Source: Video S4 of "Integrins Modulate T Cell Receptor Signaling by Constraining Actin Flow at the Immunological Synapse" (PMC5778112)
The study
The authors let T cells spread on artificial surfaces that mimic contact with an antigen-presenting cell, and film the actin network at the contact. They compare surfaces that engage the T cell receptor only with surfaces that also carry the integrin ligands ICAM-1 or VCAM-1, in Jurkat cells and primary human T cells.

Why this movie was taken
It is the no-integrin-ligand condition for primary cells. A primary human CD4+ T cell blast, expanded from blood, spreads on a glass coverslip coated with anti-CD3 antibody alone. Green is GFP-Lifeact, which labels F-actin. Spinning disk confocal; each frame is a rendered stack of 3 planes 0.25 µm apart near the coverslip. Methods state frames every 1–2 s for 4 min (121 frames fits about 2 s), starting at least 3–5 min after cells were added. Playback is 20× real time. Scale bar 10 µm. The authors call the outer 20% of the contact radius the lamellipodial region.

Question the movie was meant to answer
How, if at all, does the actin network move in different parts of the contact, in which direction and how fast, when only anti-CD3 is present?

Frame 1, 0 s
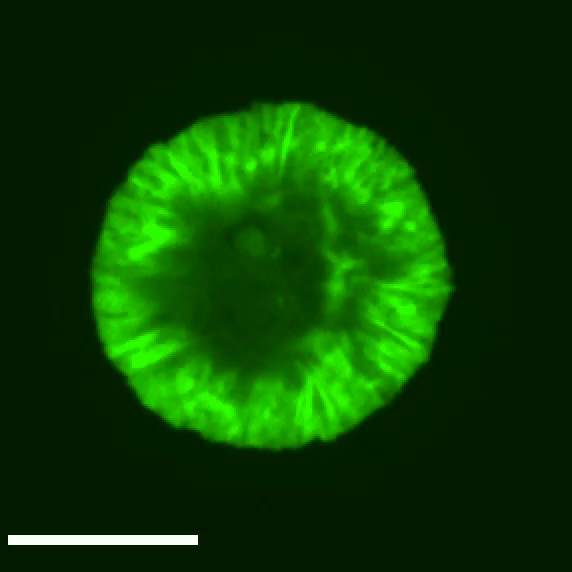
This T cell blast has flattened against anti-CD3, which stands in for peptide–MHC and triggers the T cell receptor with no integrin ligand alongside. In T cells generally, receptor signalling through Lck, ZAP-70 and LAT drives WAVE2–Arp2/3 to build branched actin at the contact edge, while formins add longer filaments. Polymerization against the membrane pushes the network backward, myosin II pulls on it further in, and filaments disassemble toward the centre; this flow helps carry receptor clusters inward. Bound integrins can couple the network to the substrate and resist it. Here that brake should be largely missing, so the movie tests how actin moves on receptor engagement alone.

The cell is already well spread, with a nearly circular contact about 19 µm across, so the symmetric stimulus has given it no obvious front. Lifeact shows F-actin concentrated in a ring roughly 4 µm wide, deeper than the outer-20% lamellipodial region (about 2 µm). Radial streaks cross the ring, probably bundles or ruffles, and brighter patches mark denser network. The centre is actin-poor, as in a mature synapse, apart from a faint round body and a ragged strand along one side, perhaps a remnant of inner network. One frame cannot show flow or its direction.

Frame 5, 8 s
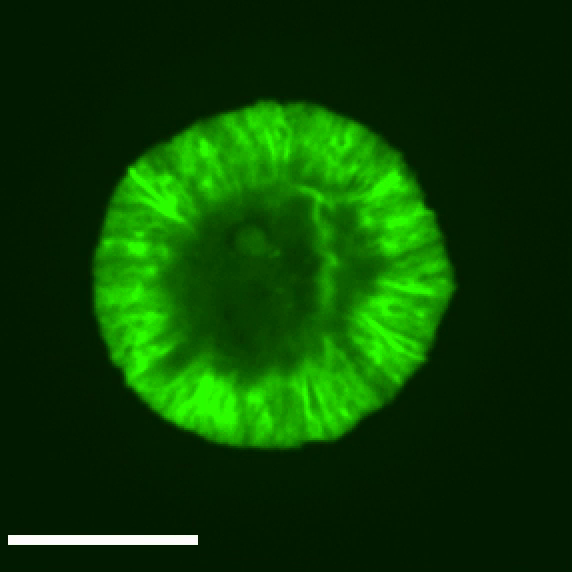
The actin network is flowing inward all around the contact while the contact stays the same size, so assembly at the edge is roughly balanced by rearward transport and loss. Within the ring, fine F-actin texture moves about 0.5 µm toward the centre every 2 s (roughly 0.25 µm/s). The inner strand follows more slowly, shifting about 0.6 µm in 8 s (roughly 0.08 µm/s). The round central body stays put, so this is not drift of the whole cell.

As it moves, the strand loses its side branches, thins and straightens, and its upper end curves along the ring's inner margin. That now looks less like a remnant than an actomyosin arc, a contractile bundle known from other T cells, probably drawn taut by myosin II, which is not labelled here.

The slower strand lies inside the fast ring, so the flow probably brakes where the dense network ends. Patches and streaks in the ring also rearrange as they travel: F-actin fills gaps along the inner margin, and a dense wedge of radial bundles has appeared on the side opposite the strand. Small notches in the edge open and close without net retraction.

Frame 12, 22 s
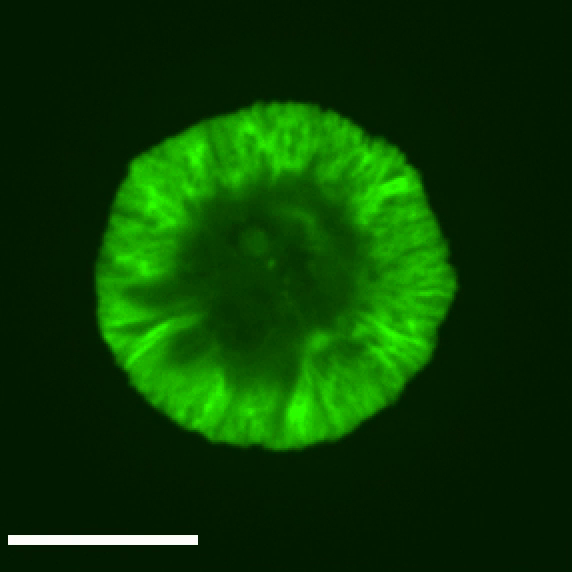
The inner actin strand is being dismantled as it moves centreward, so filament loss keeps pace with transport and no continuous inner ring builds up. Its straight lower part barely advances and fades mostly between 12 and 18 s. The curved upper end travels up to about 1.3 µm over the 14 s (roughly 0.09 µm/s); it is brightest near 16 s and has lost over half of that contrast by 22 s, though it is still visible. This fits cofilin-type severing and depolymerization, but lifting out of the thin imaged volume could also dim it. The piecemeal fading weakens my idea of a taut contractile arc.

A replacement may be starting: near the strand's former lower end, F-actin has bulged inward from the ring, leaving an actin-poor pocket behind it. Across the contact, radial bundles lean together and reach inward while dark gaps open between them, and the earlier dense wedge has dispersed. Uneven inward pull could do this. The outer edge holds its position, so the cell is remodelling its network without spreading or retracting.

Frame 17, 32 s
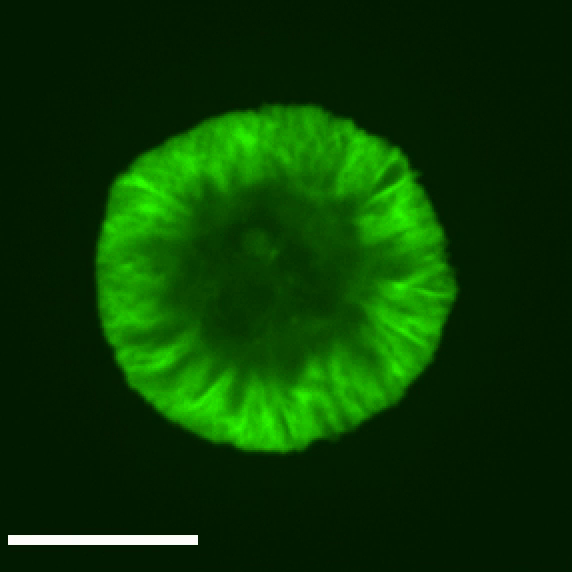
The ring sheds F-actin at its inner margin and refills from outside, so the network is renewed while the contact keeps its size. The inward bulge did not build the replacement strand I suggested. It loses its connection to the ring between 24 and 26 s, sits as a short isolated bar, then spreads and fades almost completely by 32 s, having moved less than 1 µm centreward. The last of the old curved strand advances only another 0.1-0.2 µm and disappears around 28 s. Because both pieces dim while barely moving, severing and depolymerization probably remove them, though lifting out of the imaged volume remains possible.

The actin-poor pockets behind the bulge and beside the radial bundle across from it refill within 4-8 s, consistent with continued assembly and inward flow. That bundle frays and weakens while others form elsewhere, so bundles are transient. Small central puncta persist with only slight drift, giving no sign of comparable flow in the centre.

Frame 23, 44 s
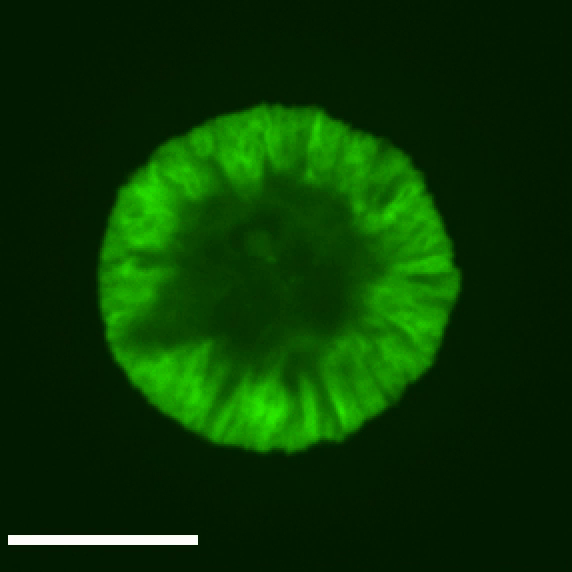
The ring's assembly has become patchier around the edge, so the network turns over in sectors while the contact keeps its size. On the flank away from the vanished strand, where the long radial bundle had frayed, several bundles gather between 36 and 40 s into one dense, sharp-sided wedge. The network beside it thins into an actin-poor gap that by 44 s reaches within about 1 µm of the edge. Lateral gathering plus filament loss outrunning supply could both contribute.

A shallow notch marks the edge here at 40 s and closes by 44 s, leaving a rim of F-actin outside the gap. Farther along the same flank, an edge notch at 38 s is followed by a radial cleft at 40 s, refilled by 44 s. Both fit brief local lapses in edge assembly, followed by recovery, with missing actin carried inward; brief lifting of a weakly attached margin could look similar.

The strand's former side lapses first and recovers first: an actin-poor pocket beside a dense wedge reaches deep into the ring there at 34-38 s and fills with radial streaks by 42 s. The round central body and its neighbouring punctum barely move, so the centre still shows no comparable flow.

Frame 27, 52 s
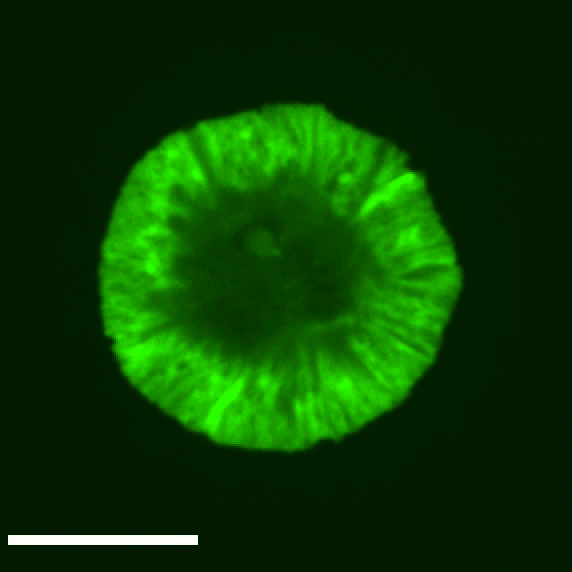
The ring restores its F-actin where it had just thinned, so the lapse was local and reversible. The large gap narrows from its sides to a slit by 48 s and fills with fine radial streaks by 52 s, while the contact stays the same size. Across the ring on the same side, a smaller actin-poor pocket shifts inward by roughly 1 µm between 46 and 50 s as F-actin fills in outside it, then opens into the centre. That fits edge assembly feeding inward flow, though new filaments growing in place could contribute.

In another sector, the ring's inner margin separates as a tangential strand, distinct by 48–50 s with a depleted pocket behind it, and already fainter at 52 s. Shedding therefore recurs around the contact. Two thick, dense radial bundles also form within about 4 s, one where a cleft lay at 48 s; lateral gathering of filaments or a membrane fold could explain them. The central body barely moves.

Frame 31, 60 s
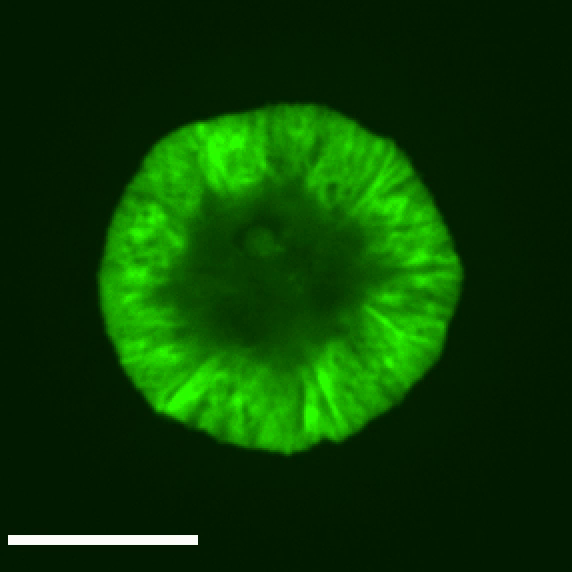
Most of the ring's densest bundles come and go within seconds while the features between them flow inward, so the network is renewed under a steady edge. The two thick bundles of 52 s do not last: the first broadens into a patch by 54-56 s and gives way to fine radial streaks, and the second has dispersed by 56 s. Sideways spreading favours loosened filaments or a relaxing fold over stable cables. A new bundle forms in the second's sector by 58 s, and elsewhere F-actin builds into a block about 3 µm wide, with the ring thinning beside it.

Two small pores shift centreward about 0.7-0.8 µm per 2 s between 56 and 60 s, and the inner tip of a slender radial bundle advances about 1.5 µm from 54 to 60 s. These features are at the fast end: texture across the whole outer ring moves about 0.26 µm/s, falling to about half that at the ring's inner margin. Pore refilling or bundle elongation could add to the pores' and tip's apparent speed. The falloff fits the still slower inner strands and means the flow brakes gradually as it moves inward.

The tangential strand is nearly gone by 54 s, and the central body stays put.

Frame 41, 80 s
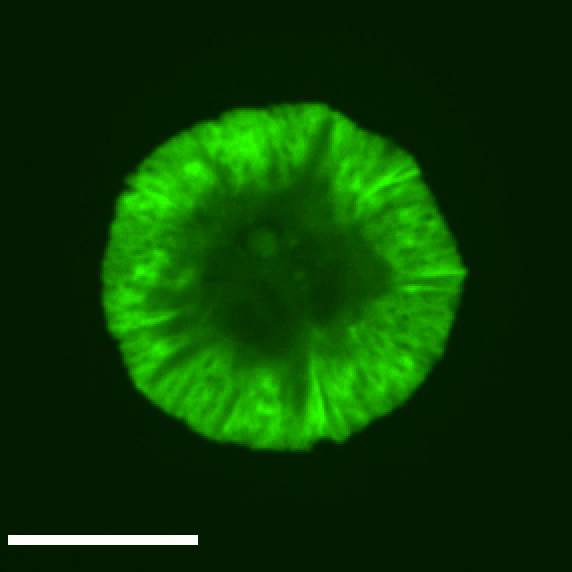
The ring is losing F-actin from its inner margin faster than it is supplied in two sectors, while the edge stays put and the contact remains about 19 µm across. A radial cleft beside the dense block at 64 s narrows by 66 s and fills by 70 s, so lapses there still recover quickly. In a neighbouring sector, the inner margin thins after 70 s and by 80 s an actin-poor channel reaches within about 1 µm of the edge. Farther around, the margin retreats outward by 1-2 µm between 76 and 80 s. Retreat against the inward flow suggests net disassembly, perhaps after a brief drop in edge assembly, though lifting from the imaged volume could contribute. Beside this retreat, radial bundles meet the edge at a small point, possibly a local protrusion.

One V-shaped pair of bundles keeps its place at a notched edge throughout the 20 s, an exception to the rapid turnover of dense bundles, although individual strands within the pair still change. A site of steady local assembly or a fold in the membrane could hold it there. The central body barely moves.

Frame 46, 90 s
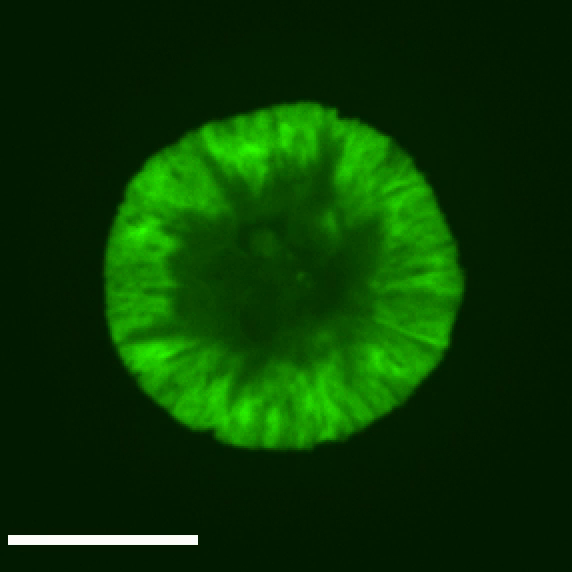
The ring keeps carrying F-actin inward and losing it at its inner margin, and two discrete patches now make that flow easier to follow. One, beside the V-shaped bundles, moves about 1 µm centreward between 82 and 86 s; the other, about a third of the way around, moves roughly 2 µm from 80 to 88 s. Both give about 0.25 µm/s, matching the ring-wide flow, and both fade near the inner margin. Elsewhere a fragment pulls away from that margin after 84 s. It covers about 0.7 µm from 86 to 90 s (roughly 0.15-0.2 µm/s), already slower than the patches, so material decelerates as it leaves the ring.

Supply still varies by sector. The V-shaped pair disperses between 82 and 84 s as the cleft beside it fills, so it was longer-lived but not stable. The retreated margin advances about 1 µm inward again, and the small point at the edge blunts, arguing against sustained protrusion. The actin-poor channel, however, stays open throughout, and a second cleft deepens across the same sector, perhaps reflecting weaker local assembly. Contact size and central body are unchanged.

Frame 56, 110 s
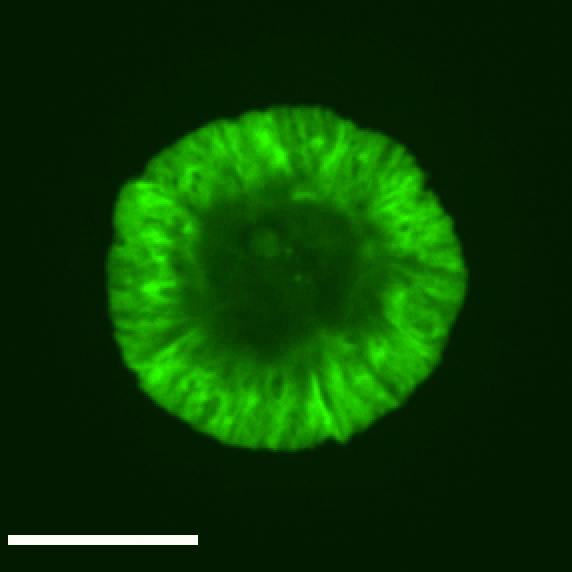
The ring reseals the sector that had stayed open longest, so the supply lapse there was prolonged but reversible. At 96 s bright radial bundles occupy the outer parts of the channel and second cleft while their inner ends are still depleted. The inner parts fill by 100-104 s, leaving a nearly continuous ring. This outside-in order favours renewed edge assembly feeding inward flow over filaments growing in place throughout the gap.

Shedding continues meanwhile. The fragment that had left the margin slows further, moving about 0.7 µm toward the centre from 90 to 100 s (roughly 0.07 µm/s), then fades out by about 104 s. This one piece therefore shows the braking directly: it dropped to less than half its earlier speed within a few seconds of leaving the dense ring, and disassembled before reaching the centre. A longer tangential strand, distinct at 94-96 s, fades similarly, and a short bar marks the resealed margin at 110 s.

A notch forms beside a dense bundle after 104 s, so edge assembly remains locally uneven. Contact size and the central body are unchanged.

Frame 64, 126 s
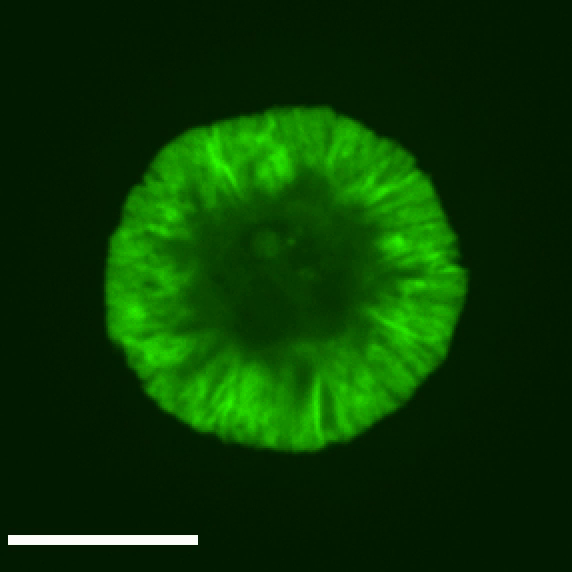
The ring goes on flowing inward and renewing itself from outside, and lapses in its supply still last only seconds. On one flank a radial cleft opens by 116 s and has largely refilled by 124 s. Across the contact, a pocket appears beneath a persisting rim of F-actin over the same period, and radial bundles fill it by 124 s, leaving a small edge notch. In a third sector, a bright bundle takes over beside a narrow cleft between 120 and 124 s.

Two dense patches in different sectors each move about 1.1-1.2 µm, mainly centreward, from 116 to 120 s. Their roughly 0.3 µm/s is close to the 0.26 µm/s of the ring as a whole, so dense patches travel with the surrounding network rather than independently of it.

The short bar at the inner margin fades by 116 s after barely moving. The margin behind it then retreats, so loss outpaces supply there. A sharp radial bundle re-forms by 124 s near where one had dispersed, perhaps at a recurrent fold or assembly site. Contact size is stable, and the central body and puncta show no comparable flow.

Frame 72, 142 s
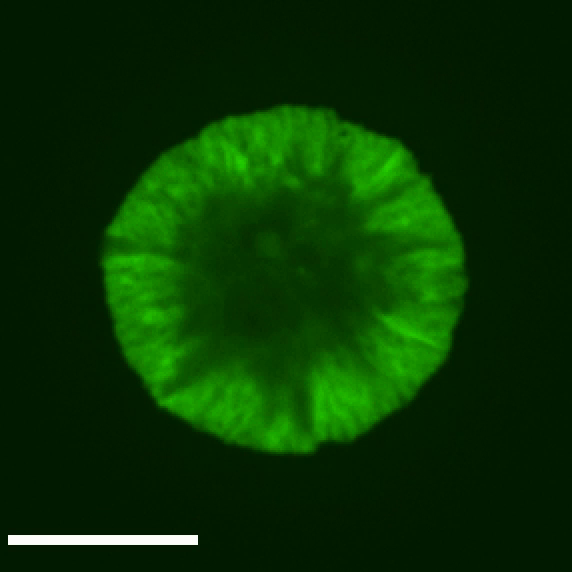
The ring goes from nearly continuous to divided into sectors, so F-actin loss briefly outruns supply at several sites while the contact stays about 19 µm across. By 132 s the ring has filled around the sharp bundle and the bundle has dispersed. From 136 s, several radial clefts open, and by 142 s one reaches the edge while others leave only a thin rim. Between them the network stays dense and finely streaked. Patchy edge assembly is the likeliest cause; sideways gathering into wedges could add to it. The whole ring and the central body dim and soften over the same seconds, so a small focal shift exaggerates the loss, but it would not cut sharp clefts between dense sectors.

One cleft reopens where the sharp bundle stood, flanked by a new dense bundle that broadens into a wedge by 142 s. This supports a recurrent fold or assembly site, still marked by an edge notch. Elsewhere, a notch at 140 s gives way to a pore behind a restored rim, probably as edge assembly resumes.

The inner margin sheds faint fragments on opposite flanks. The central body stays put and its neighbouring punctum is harder to see, as expected from the softer focus.

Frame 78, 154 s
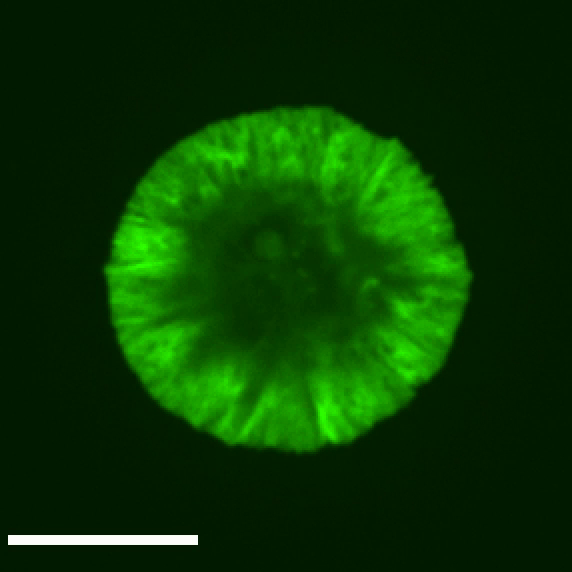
The ring refills the clefts that had split it, and at two sites the refilled sector becomes denser than its neighbours, so edge assembly there may rebound strongly after a lapse. The cleft that reached the edge closes by 146-148 s, and a block of F-actin about 3 µm wide stands there from 150 s. Near another edge notch, a cleft visible at 146-148 s gives way to a dense bundle by 150 s, which broadens into a patch by 154 s. Renewed Arp2/3-driven branching could explain this; sideways gathering or a membrane fold could contribute. The image is softest and dimmest at 144 s and sharpens by 154 s, so refocusing inflates the overall gain, but not the contrast between these sites and their neighbours. Meanwhile, new clefts open beside a sharp-sided wedge, so supply remains uneven under a nearly steady edge.

At the inner margin, a curled strand separates around a depleted pocket by 150-152 s and moves roughly 0.7 µm centreward by 154 s. At about 0.15-0.2 µm/s, it falls between the ring and inner-strand speeds, fitting gradual slowing. The central body and its neighbouring punctum stay put.

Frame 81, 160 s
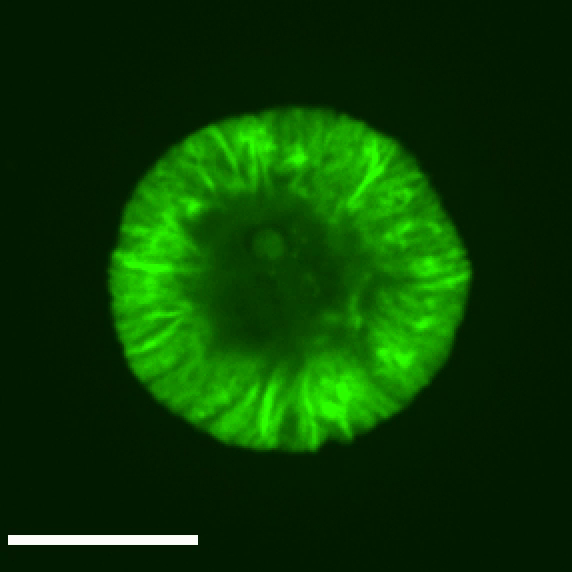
The ring refills the clefts between its sectors and becomes nearly continuous again, while dense F-actin keeps flowing inward under a steady overall edge. The depleted gaps on the flank of the dense block fill from 156 s, and the block itself breaks into finer streaks by 160 s, so locally raised density does not last. The ring and the central body brighten and sharpen together at 156-160 s, so better focus accounts for part of the apparent recovery.

A dense bundle on another side broadens into a patch by 156-158 s and moves roughly 0.7 µm centreward by 160 s, when a notch opens behind it. Assembly there probably lapses after a burst, although a relaxing membrane fold could look similar.

A looped patch in the ring compacts and travels about 1 µm from 156 to 160 s (0.25 µm/s), at the speed of the ring as a whole. The curled strand uncurls into a longer tangential arc, its middle moving only about 0.1 µm/s, which again supports slowing inward. A second inner strand fades almost in place by 160 s, fitting disassembly. The central body stays put.

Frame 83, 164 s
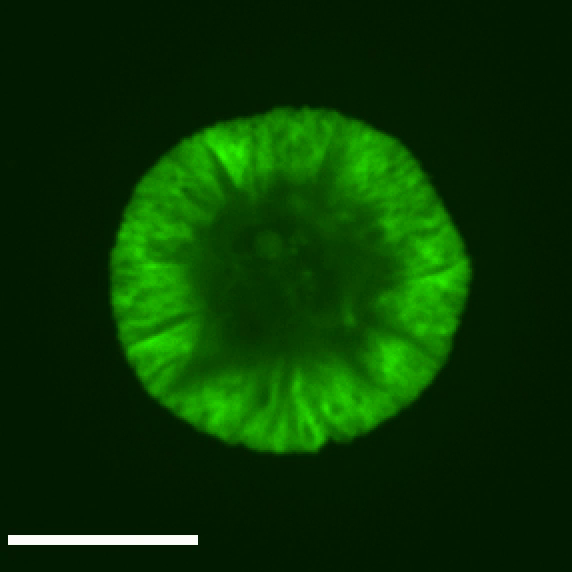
The ring's F-actin thins along most of its inner margin, so loss outpaces supply more widely than in the earlier single-sector lapses, though the contact edge holds. The margin retreats outward by about 1-2 µm in several sectors, mostly by 164 s, and new radial clefts divide the ring. The forked bundle on one flank frays by 162 s and then disperses, as does the dense patch beside the notch. Elsewhere a bundle sharpens at 162 s and becomes the border of a dense wedge by 164 s, perhaps through sideways gathering or renewed edge assembly.

Widespread severing and depolymerization could explain the retreat. But the stationary central body dims and fine streaks soften at the same time, so a small focal shift probably exaggerates the loss.

The tangential arc shrinks to a short remnant, which moves about 0.3 µm centreward in 4 s (roughly 0.08 µm/s), matching earlier inner strands and again supporting slow inward transport combined with disassembly.

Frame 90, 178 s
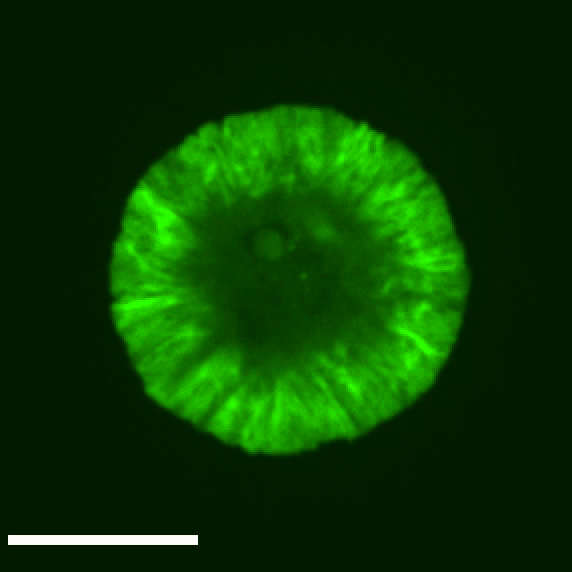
The ring rebuilds the inner F-actin it had just lost, so the wider thinning was as reversible as the single-sector lapses. From 172 s its inner margin advances about 1 µm in several sectors, fitting renewed edge assembly feeding inward flow. The central body and fine streaks also sharpen, so refocusing explains part of both the loss and the recovery.

Local supply still lapses for only seconds. One radial cleft deepens by 168 s and closes by 172 s; another, beside a curved bundle, narrows after 172 s and is largely filled by 176 s. On one flank a cleft at 172 s is bordered by a dense bundle at 174 s, through renewed local assembly or a fold, and a nearby bundle broadens into a wedge by 178 s.

The arc remnant is nearly gone by 168 s without moving far. Near the central body, a diffuse patch appears faintly by 166-168 s, drifts about 0.3 µm centreward and brightens severalfold by 174 s, then stays put. It gains far more than the body beside it, so refocusing alone does not explain it. Local actin assembly is possible, for example around a vesicle or as a focus of the WASP-dependent kind described in other T cells (PMC4355629), or a structure may have settled toward the coverslip. The contact size holds.

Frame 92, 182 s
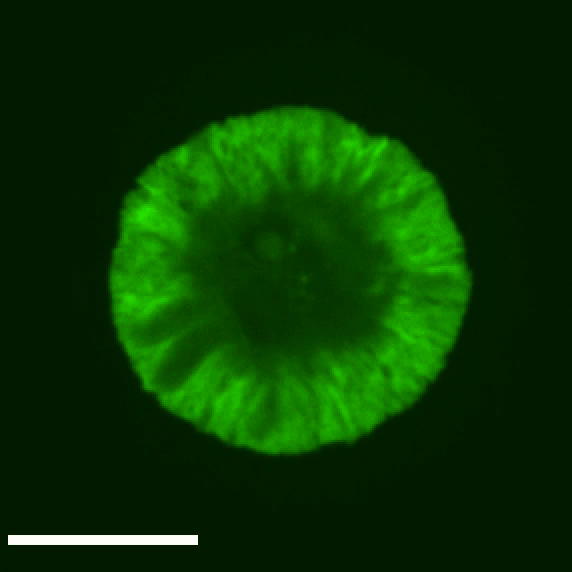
The ring abruptly loses F-actin in one sector, and flow alone cannot explain how fast. Beside the dense bundle on that flank, the network dims along its whole depth by 180 s, and by 182 s two radial channels, each about 1 µm wide and 3 µm long, are open with a thin strip of F-actin between them. At the ring's 0.26 µm/s, transport would clear only about 1 µm in 4 s, so local severing and depolymerization, sideways gathering into the flanking network, or lifting of the membrane must contribute. A rim less than 1 µm wide persists outside both channels, so the edge keeps or has resumed assembly and does not retract.

Elsewhere the dense bundles broaden or disperse into more even network, while a notch beside a bundle on the opposite side deepens. The diffuse patch beside the central body loses about two thirds of its contrast without moving, so it was a short-lived local accumulation. The body also dims slightly, so a small focal shift may contribute there, but it would not produce such sharply bounded channels. The contact size holds.

